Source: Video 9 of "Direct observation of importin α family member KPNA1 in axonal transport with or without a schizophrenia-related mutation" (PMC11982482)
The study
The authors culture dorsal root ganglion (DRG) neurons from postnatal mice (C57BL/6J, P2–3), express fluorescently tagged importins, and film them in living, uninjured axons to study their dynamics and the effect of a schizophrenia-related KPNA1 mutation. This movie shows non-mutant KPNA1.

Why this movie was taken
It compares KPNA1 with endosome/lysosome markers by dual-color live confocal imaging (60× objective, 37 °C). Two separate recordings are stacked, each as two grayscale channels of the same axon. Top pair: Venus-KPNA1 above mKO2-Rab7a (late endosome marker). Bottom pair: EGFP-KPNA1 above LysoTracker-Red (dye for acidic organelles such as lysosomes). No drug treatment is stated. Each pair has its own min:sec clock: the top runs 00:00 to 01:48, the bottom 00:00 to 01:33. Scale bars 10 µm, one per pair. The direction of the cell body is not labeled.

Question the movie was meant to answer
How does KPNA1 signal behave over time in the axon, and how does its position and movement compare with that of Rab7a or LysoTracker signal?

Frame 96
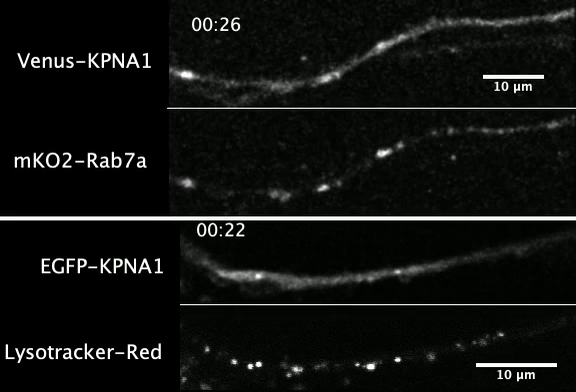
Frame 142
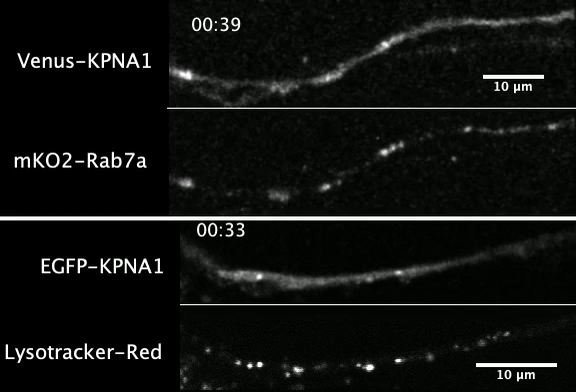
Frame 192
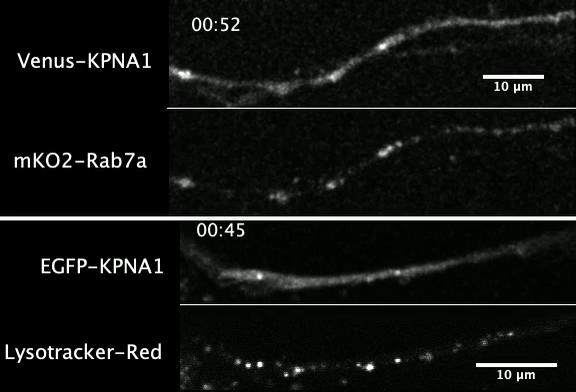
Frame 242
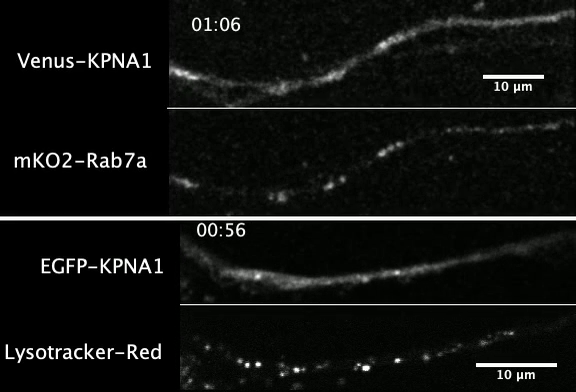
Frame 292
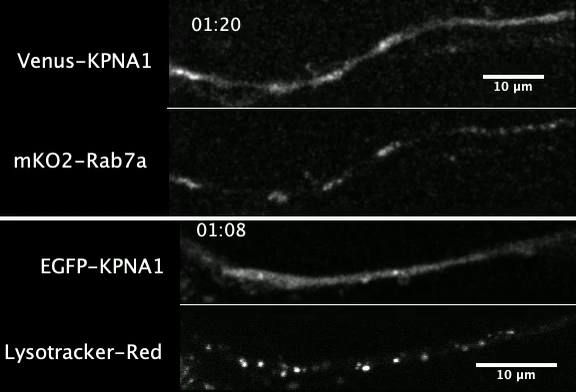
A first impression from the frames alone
KPNA1 travels both ways with a single shuttling late endosome in an uninjured axon. Seen: a Rab7a bead runs outward by several micrometres (about 00:26-00:34), returns, runs outward again (about 01:04-01:14), then partly turns back, at up to about 0.5 µm per second. A weak KPNA1 peak keeps pace through the reversals while neighbouring beads stay behind. Established: importins are linked to dynein-driven retrograde transport after nerve injury, and late endosomes carry opposing motors. Inference: KPNA1 may ride on or be tethered to a Rab7a carrier at rest, so its movement would follow the endosome's bidirectional motors rather than a dedicated retrograde complex. A locally thicker patch of cytoplasm moving with the endosome would look similar.

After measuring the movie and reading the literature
Import factor shuttles with one endosome, as published
In one healthy nerve fibre a faint spot of the nuclear import protein KPNA1 runs back and forth with one late endosome, but the paper already plots this same spot as co-moving and proposes the same explanation.

In an uninjured sensory axon one Rab7a bead shuttles several micrometres and a weak KPNA1 peak goes with it. The count is one bead in one axon, followed through three of three long runs. Three tests that the mechanism needs cannot be run here: a Venus/mKO2 single-label control, a volume marker in the same axon, and motor inhibition on this bead.

The file shows each image twice, leaving 198 frames at about 0.55 s. The bead runs out 3.6 µm from 24 to 33 s, returns by 48 s, jitters, runs out 4.6 µm from 64 to 76 s and partly returns, at about 0.45 µm/s. I tracked Rab7a alone and then read Venus on that track after removing fixed structure. No shifted copy of the track scored as high, and the best match was at zero offset and zero delay in the three long runs. The pause at 33-41 s is weak (p 0.08), and the pause at 88-101 s overlies a standing KPNA1 patch.

A moving thick patch is unlikely: 22,010 placements of this track in the free-mCherry movie reached 0.034, against 0.217 for Venus, while a planted 20% peak scored 0.117. That is another axon. Leakage of mKO2 is less well excluded. In the mutant movie a bright fast Rab7a bead shows almost no EGFP while two slower moving ones do, but the green label there is EGFP. Within this movie the ratio test is not decisive: 0.42, 0.45 and 0.62 in the clean runs, with broad intervals, and low beads are not clearly zero. I withdraw my earlier use of that ratio. A shuttling LysoTracker organelle in the lower pair has only a weak EGFP excess (4.0±1.2), so generality is not shown.

Co-motion is seen. Riding on the endosome is the likeliest reading, about 78%. Opposing motors as the cause are untested here, and the cell-body side is unlabelled.

None of this is new. Figure 4E is the kymograph of this axon and traces this same zigzag bead in orange, the colour for comigration (matched). The paper reports over half of KPNA1 spots comigrating with Rab7a, supports proximity by ligation assay, and argues for endosome hitchhiking, tug-of-war and movement not limited to retrograde (Fig. 7A). The nearest other paper opened, PMC2718615, models injury-driven importin transport without Rab7a. What I add is only speeds, zero lag and a null test for one bead.

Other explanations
1. mKO2 bleed into Venus (about 15%, raised from 7%): ratios across runs of the bead barely differ; low beads are not clearly zero (b530 0.21 [0.06-0.37], b462 0.36 [0.23-0.49]). Against it: the E448X bead without EGFP, but EGFP is not Venus and gain may differ.
2. Thicker axoplasm moving along (about 6%): not found in free mCherry with a working positive control; not tested in this axon.
3. Chance or noise (under 1%): shifted-track null.
4. KPNA1 inside the organelle, for example being degraded: not separable, a form of the best explanation.

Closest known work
PMC11982482 (source, opened): same bead, same comigration call, same model. Left as new: only run speeds, zero lag and a shifted-track null for this bead.
PMC2718615 (opened by keyword): models dynein carrying importin complexes retrogradely after injury; no Rab7a carrier, no live KPNA1.
PMC10035078 (abstract opening only): bidirectional late endosomes in dendrites, no importin.
PMC12872394 (abstract opening only): Rab7 phosphorylation and axonal endosome direction, no importin.

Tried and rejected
Withdrawn: the claim that the KPNA1/Rab7a ratio rises to about 1.0 as Rab7a fades. The late value (1.03 at 88-101 s) sits on a standing KPNA1 patch.
Withdrawn: equally bright beads with no KPNA1 in this movie. b462 gave -0.03 with the tracker but 0.36 [0.23-0.49] at fixed position. 9 of 11 bead tracks had KPNA1 excess above 2 SE; most are near-static and so could be fixed thick spots.
Corrected: the lower pair does contain a shuttling LysoTracker organelle (x about 496-526, 0-30 s). Its EGFP excess is weak, 4.0±1.2 on a base of 29, against 34.6±1.1 on 92 for a slowly drifting bead, so it neither clearly repeats nor refutes the finding. A fast faint LysoTracker line was unmeasurable (EGFP 17.8±20.8).
The drifting bead at x 434, traced Rab7a-only by the paper, had Venus excess 13.6±2.6: disagreement, or leakage.
First tracker jumped to a neighbour at about 42-66 s; redone with anchors from Rab7a only. NES pair matched by eye only; the track at x about 250-285 does not match fully.

